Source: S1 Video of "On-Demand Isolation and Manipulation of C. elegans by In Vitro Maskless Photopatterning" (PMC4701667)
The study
The authors project UV light patterns through a microscope to cure a hydrogel (PEG-DA) directly on agar (NGM) culture plates, building small structures around living C. elegans while watching them.

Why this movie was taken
It belongs to a test of how structures built around a worm relate to its swimming. One worm in uncured 20% PEG-DA solution is enclosed in a rectangular hydrogel frame (100 µm deep) containing an array of round micropillars. The experiment also included an open frame and a rippled microchannel; the first and last frames supplied both show the pillar array, so it is unsure whether the other layouts appear. Single view, white-light colour imaging with an SLR camera; no fluorescent marker. Strain and age are not stated. The paper gives a 5×3 mm frame and 100 µm pillars, but these do not fit the proportions in the image, so scale is uncertain. No clock or scale bar is visible in the supplied frames; the paper tracks the worm among pillars for 200 s, but playback speed is not stated.

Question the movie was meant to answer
How does the worm move within the structures, and do its path and speed depend on its surroundings?

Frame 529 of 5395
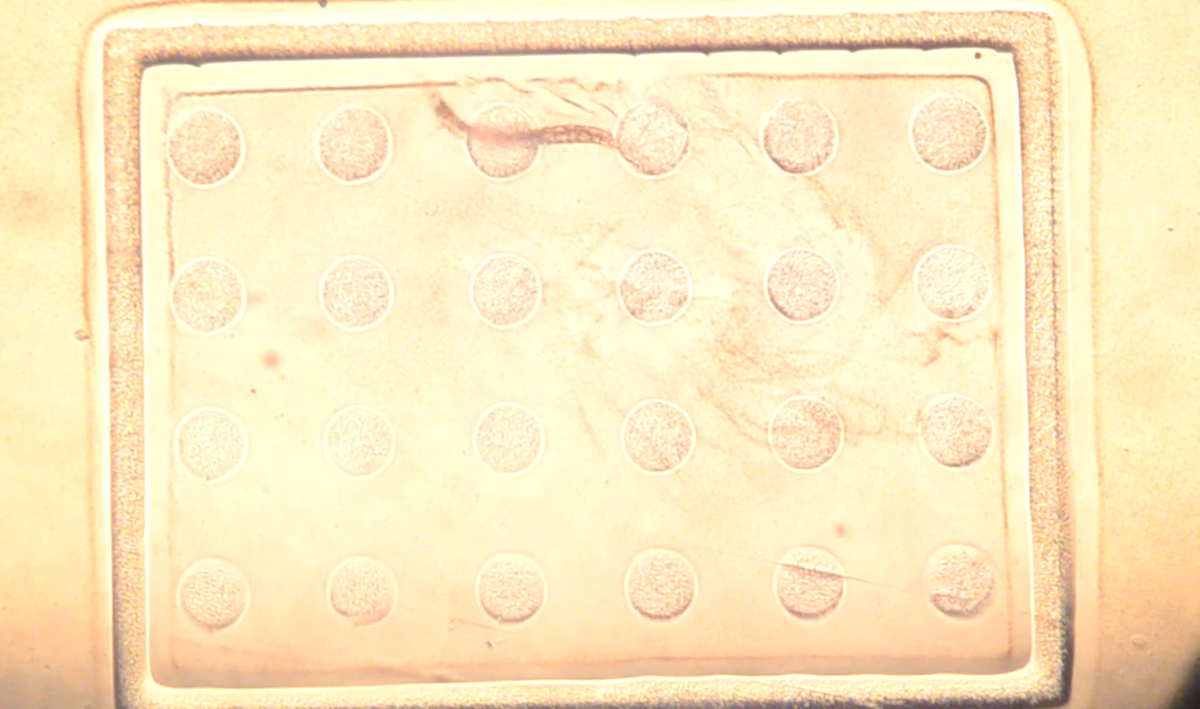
A single C. elegans is at work here: a tube of body-wall muscle in four longitudinal bands, pressed against a flexible cuticle and a pressurised body cavity. In other work, motor neurons along the nerve cords contract muscle on one side while inhibiting the opposite side, and stretch feedback helps carry each bend along the body. Bends pushing against the surroundings produce thrust: slow, tight waves when crawling, faster and longer ones in thin liquid. Touch receptor neurons can trigger reversals or turns on contact. The experiment asks how this motor system copes when fluid is interrupted by solid posts, which could block the worm or give it something to push on.

The posts are new: none is present at frame 505, and their outlines show by 514, so gel is setting around a moving animal. Until then the worm had swum in an open frame, covering only about one body length net between frames 46 and 478, which gives a comparison without posts.

The worm now lies near one long wall, among the outermost row of the 24 pillars. Its body holds a shallow bend, one end angled toward the wall and the other reaching a neighbouring pillar. The midbody blurs across one pillar's footprint, which the body already crossed as that post set, so it is probably passing above, below or through still-soft gel. The faint curved streaks elsewhere follow the worm's path in the open frame, so they are probably its tracks.

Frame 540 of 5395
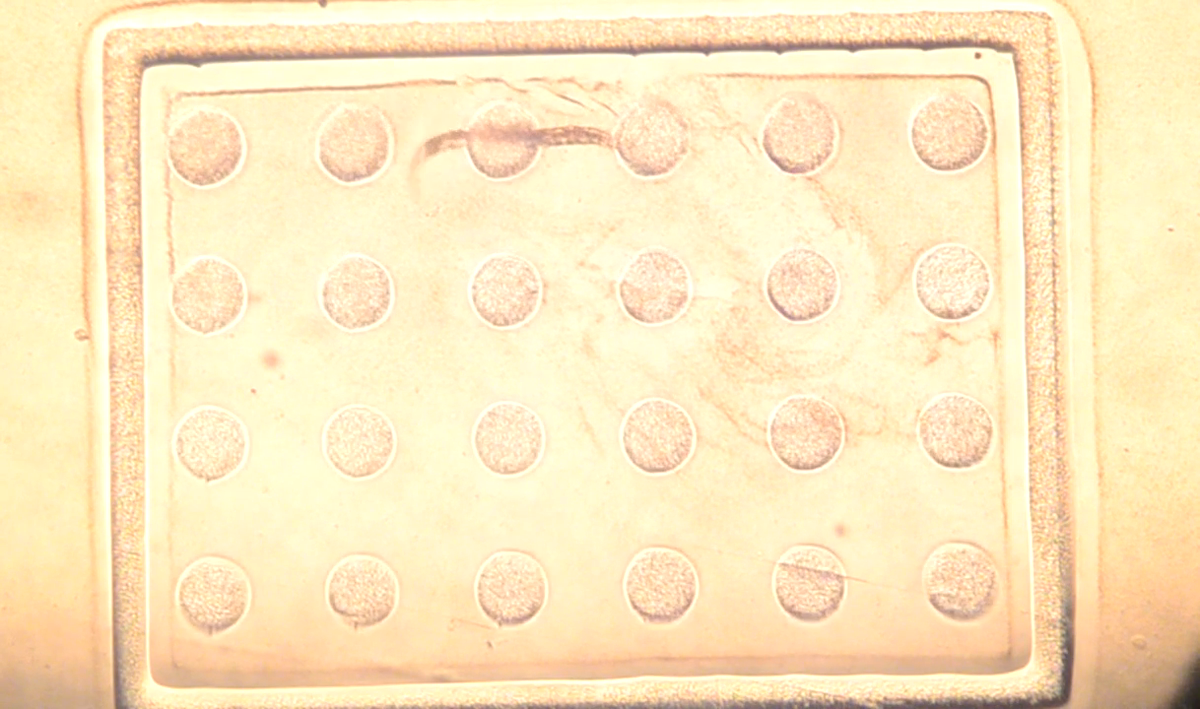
The worm is swinging its free end through a stroke while the rest of its body barely travels. The end that angled toward the wall now curves the opposite way, into the arena, while the other end stays at the neighbouring pillar and the midbody still crosses the same post. Muscle on the arena-facing side of the moving end has probably shortened as the wall-facing side relaxed, the alternation that motor neurons drive in each undulation.

The swinging end's tip is faint, probably because it moves quickly or lies out of focus. Such a stroke without net progress fits a body held or pivoting at the posts, but one partial stroke may simply be too short to show travel. The wall evidently was not trapping the free end. The midbody's blur persists in place, which favours passage above or below the post over motion blur. Whether this is forward swimming, reversal or head searching cannot be told without identifying the head.

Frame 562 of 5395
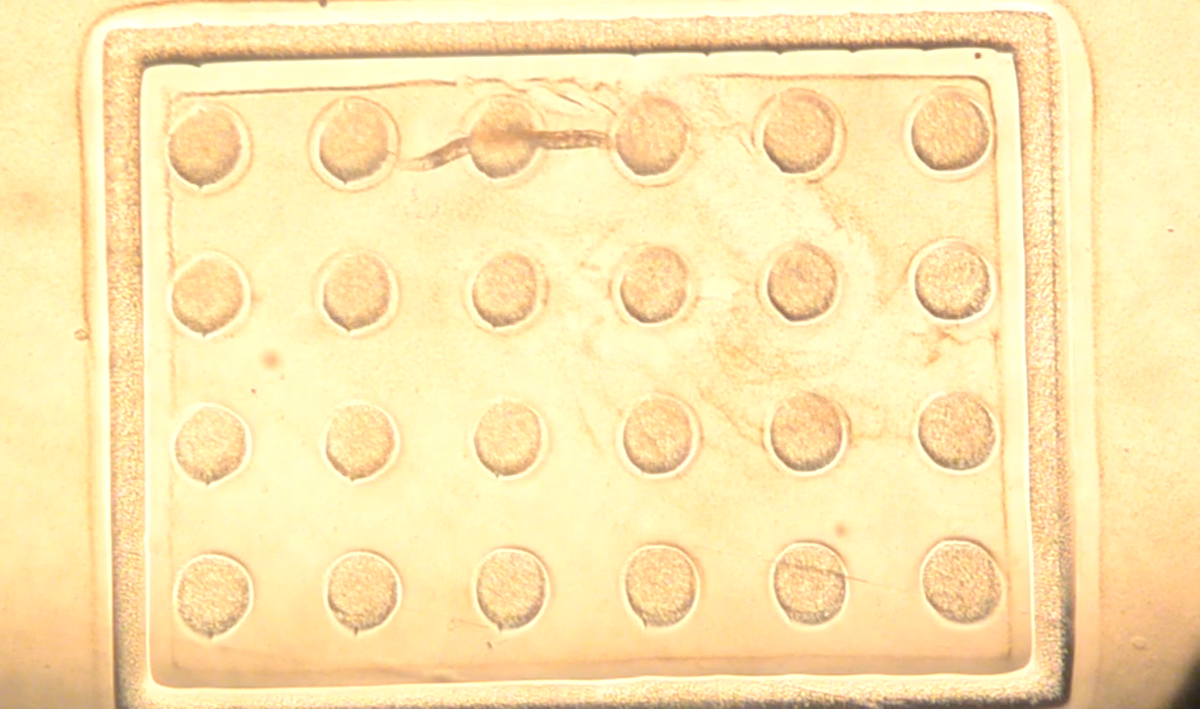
The worm has undone the sharp bend at its free end and then nearly stopped. By frame 547 that end had opened from its hook into the arena to a gentle S, its tip pointing along the row toward the next pillar, and the pose barely changes through frame 562. The contracted arena-facing muscle has probably relaxed as the opposite side shortened, with the elastic cuticle helping to straighten the body.

A quick stroke followed by a hold looks more like probing or a pause than steady swimming, though a brief beat between the sampled moments could be missed. Contact with the next post might cause the pause, or the midbody may be held at the post it crosses, since it has not advanced. The other side still meets its pillar without a clear taper, so its true tip may be hidden there, contrary to my earlier reading of that point as the body's end. The pillars' rims have been darkening since their outlines first appeared, and the lighting shifts between frames 550 and 559, probably as curing ends. The posts are therefore probably still hardening around the worm, and setting gel could add to the hold.

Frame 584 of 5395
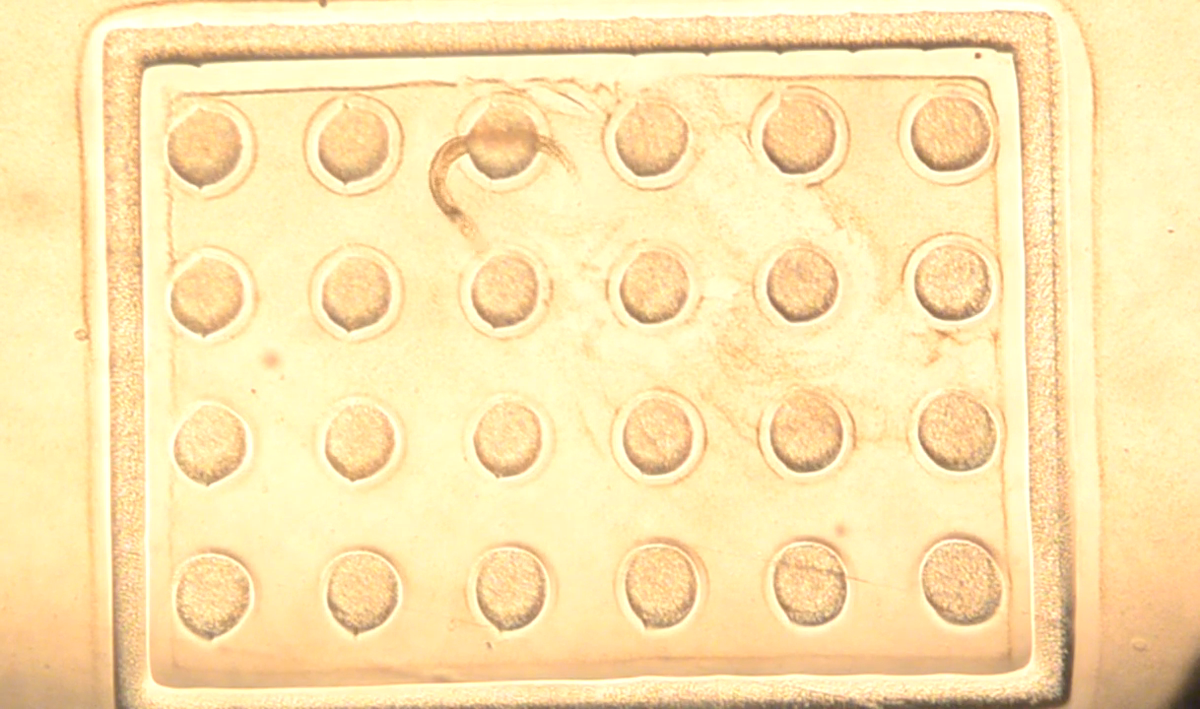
The worm has begun to slide lengthwise past the post while bending into a C, so it is now gaining ground instead of only swinging an end. By frame 573 its formerly paused free end has curled into the arena, and by frame 584 it reaches toward the second-row pillar. A dark patch in that part of the body has moved farther from the post, while the opposite end has pulled away from its neighbour pillar and shortened. Together these changes indicate real travel toward the curled end, which weakens my idea that the midbody was held fast.

The trailing end curls later, toward the same side, as if arena-facing muscle shortened first in front and then behind. In other work, C-shaped bends typify swimming in thin fluid; here the post may also guide the body or provide a pivot. The withdrawn end now shows a thin taper, perhaps the tail, which would make this forward movement, but a reversal remains possible.

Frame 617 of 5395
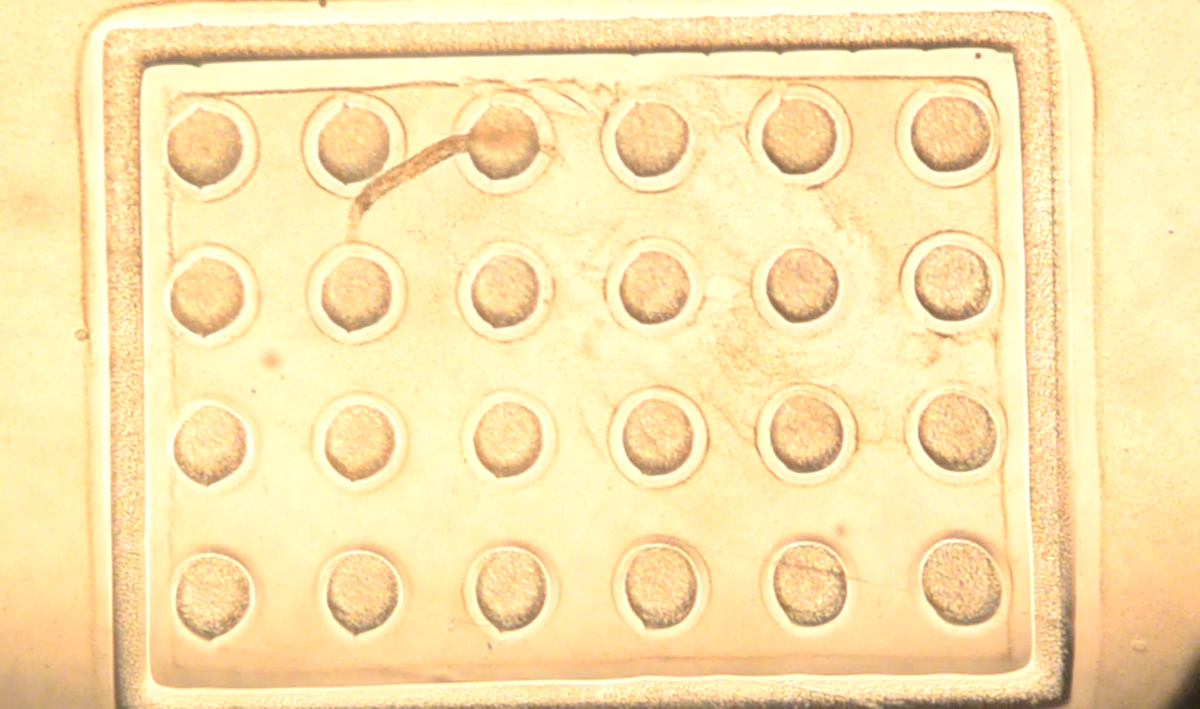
The worm keeps advancing past the post, now with alternating bends instead of the single C. By frame 595 its leading end has unrolled outward and started a wall-ward bend, while the arena-ward bend persists nearer the post. This S suggests new bends begin in front while older ones remain behind. The dark patch moves still farther from the post and the tapered end shrinks to a stub, confirming travel toward the leading end.

Around frame 601 the tip reaches the neighbouring pillar's edge, and by frame 611 it has flipped into the arena, up to the second-row pillar's rim. Touch avoidance, mechanical deflection or simply the next stroke could explain the flip. The pose then barely changes through frame 617.

The pale leading segment ahead of the dark patch is probably the pharynx, with the granule-rich intestine behind it. Together with the thin trailing taper, this favours forward movement over reversal.

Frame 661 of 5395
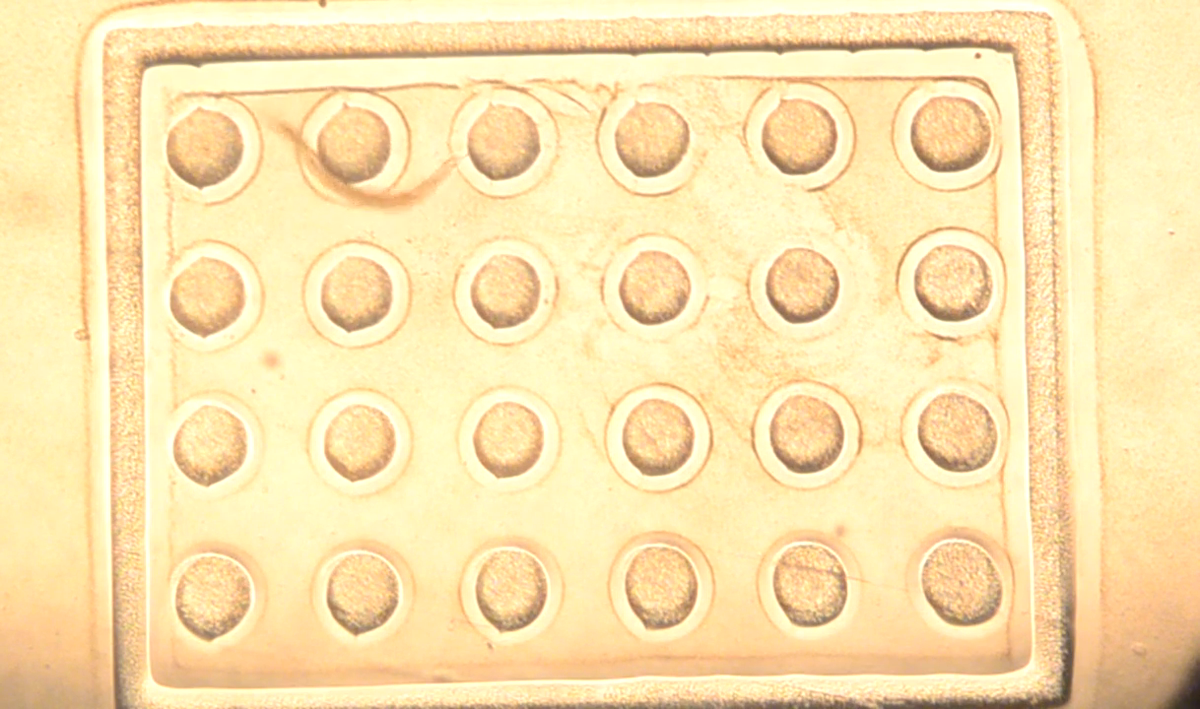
The worm has pulled its whole body clear of the post and moved forward to the next pillar along the row. The leading end first sweeps deeper into the arena beside the second-row pillar, then by frame 632 hooks back along the row as the tail stub vanishes behind the post. The body lengthens out of the post and is nearly straight by frame 646. New bends therefore start in front, while the rear follows through the post's footprint, again favouring forward movement.

By frame 654 the freed worm bows into one wall-facing C around the next pillar, probably through shortening of its wall-facing muscle, though the pillar may also turn its head. The pose then barely changes through frame 661, another brief hold. The body looks soft even so, so it has probably shifted in depth after leaving the post. That would fit passage above or below the post, which slowed the worm but did not trap it.

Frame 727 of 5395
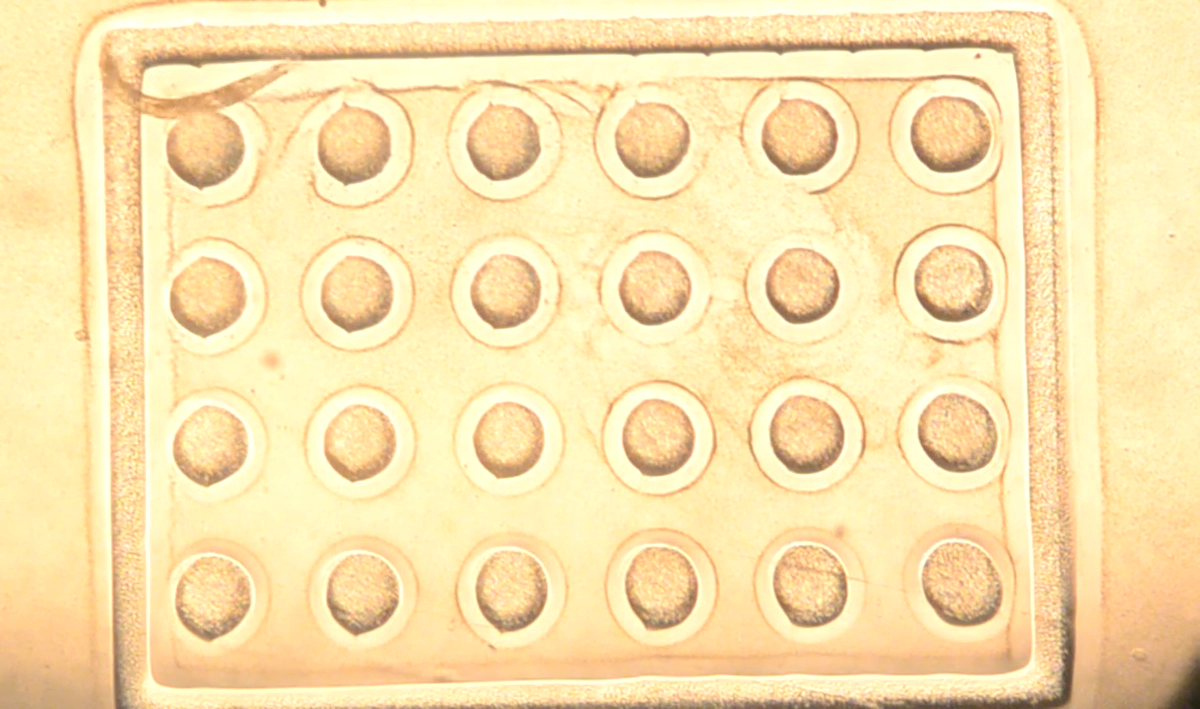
The worm has swum quickly into the corner of the frame, then kept beating there with little net progress. By frame 672 its leading end crosses the next post and reaches the short wall, while the narrower rear still trails toward the post it just left. The long stride after the hold suggests that strokes propel it well once its body is free.

By frame 683 the whole body bows into a C with both ends toward the long wall, and by 694 it flattens along that wall. The C returns at 712, gives way at 721 to an arch around the corner post with the front dipping outside the short wall, and is back by 727. Muscle on opposite sides of most of the body has therefore probably alternated, so the motor rhythm continues while the corner limits thrust. The pale tip and dark patch lie at the outer end, so the head is pushing outward.

The front overlaps the wall's footprint, so the gel may not seal the worm in one plane. A new streak between the first two posts by frame 703 lies near where the rear had swept, so it is probably a track.

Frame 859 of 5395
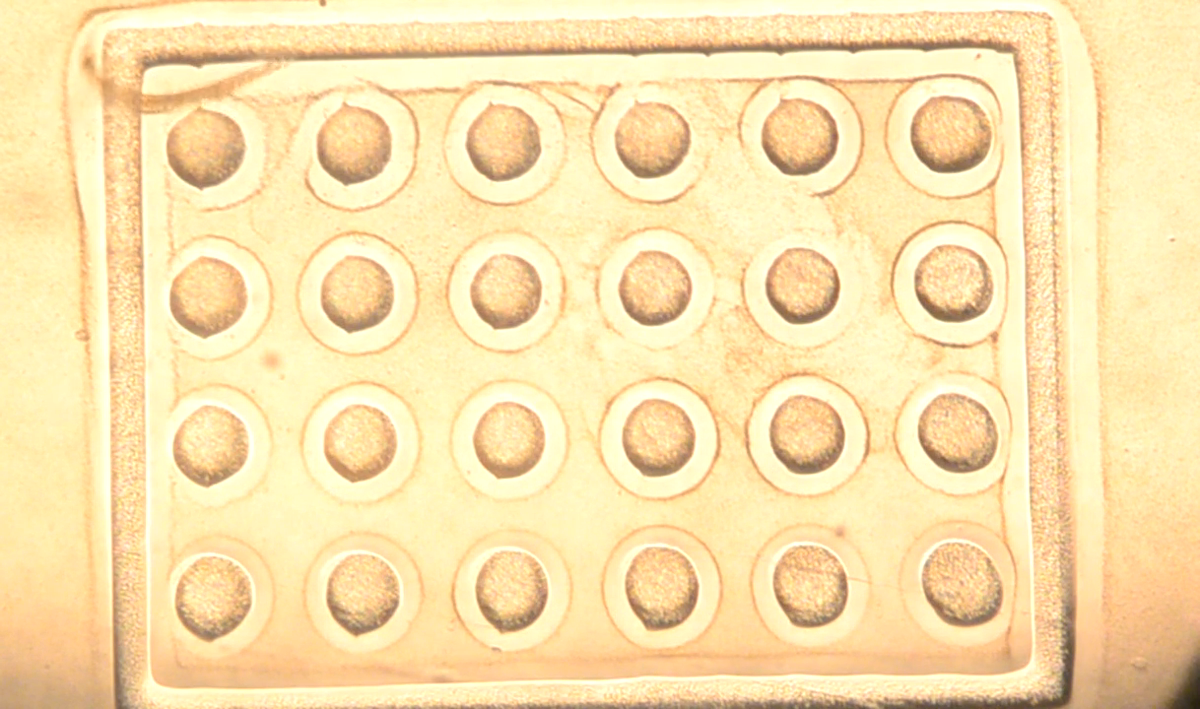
The worm beats its whole body in the corner but gains almost no ground. Its C, with both ends toward the long wall, appears at frames 730, 748, 775, 793, 820 and 838. An arch around the corner post appears between them at 739, 757, 784, 802, 829 and 847, and the C is back by 859. The rear reverses its bend along with the front, so muscle on opposite sides has probably alternated along most of the body. Each beat takes about 18 to 27 frames as sampled, or fewer if beats fell between samples.

The head, marked by a pale tip ahead of a dark patch, reaches the wall's outer edge in the arches at 739 and 847, then swings back. The strokes therefore give little thrust, perhaps because the wall blocks or drags on the front. The repeated reach to the outer edge strengthens the idea that the body passes above or below the gel, though escape has not begun. The streak between the first two posts has stayed put, favouring a track over drifting fluid.

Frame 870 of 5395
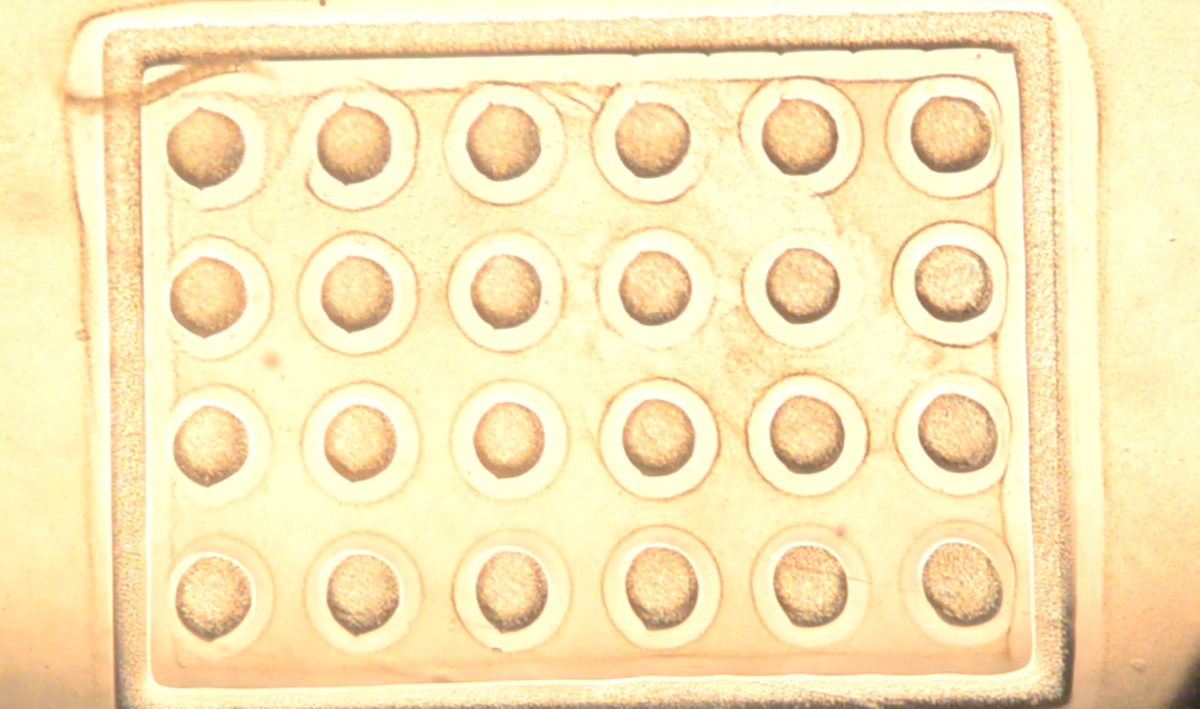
The worm is still beating its whole body across the short wall without getting farther out. By frame 861 the bend that opened toward the long wall has reversed into an arch, with the front dipping outside the frame and the rear over the corner post. By 870 the rear rises along the long wall again, while the front stays near the outer rim of the gel. Muscle on opposite sides has therefore probably alternated along most of the body.

In other work, worms beat about one and a half to two times per second in fluid (PMC2430527). A reversal within two frames would be too fast at ordinary video rates. The lighting also steps up between 856 and 865, so frames may be missing here, although the rings around the posts do not change and any gap is probably short.

The body still spans the wall, probably above or below it. The head had already reached this far outside at frame 847, so this is not yet an escape.

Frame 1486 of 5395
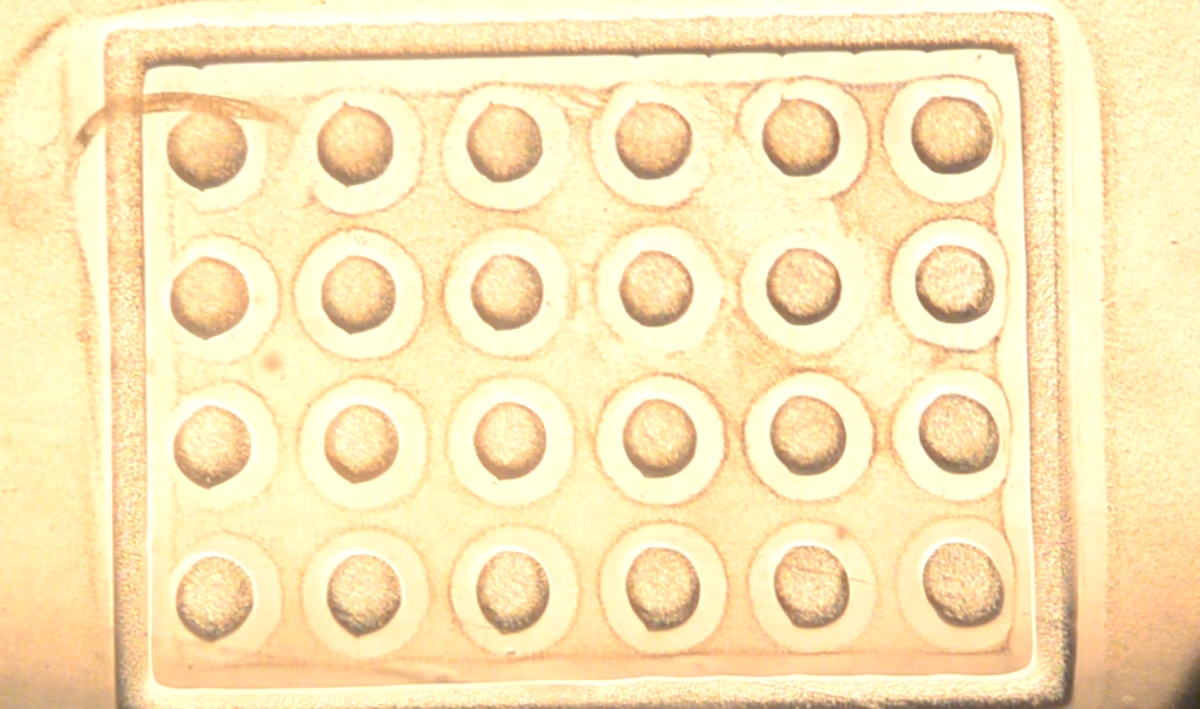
The worm keeps beating steadily but is stalled across the short wall for about 600 frames. Its body alternates throughout between a C with both ends toward the long wall, as at 973 and 1072, and an arch over the corner post with the head dipping outside, as at 1054, 1178, 1281 and 1486. Muscle on the arena-facing and wall-facing sides is therefore probably shortening in turn along most of the body. The poses repeat about every 25 frames as sampled, although a faster true beat of about 14 frames would look the same.

The body's average position stays within about a tenth of a body length, so these bends yield neither outward thrust nor retreat. The pale tip and dark patch remain outside the wall, so the head has passed it while the midbody has not. The gel may pinch the midbody, or drag on it may cancel the thrust; a thinning fluid film could add drag, although the wider, grainier halos around the posts could reflect focus alone. The motor system is plainly working, so its surroundings, rather than fatigue, more likely limit progress.

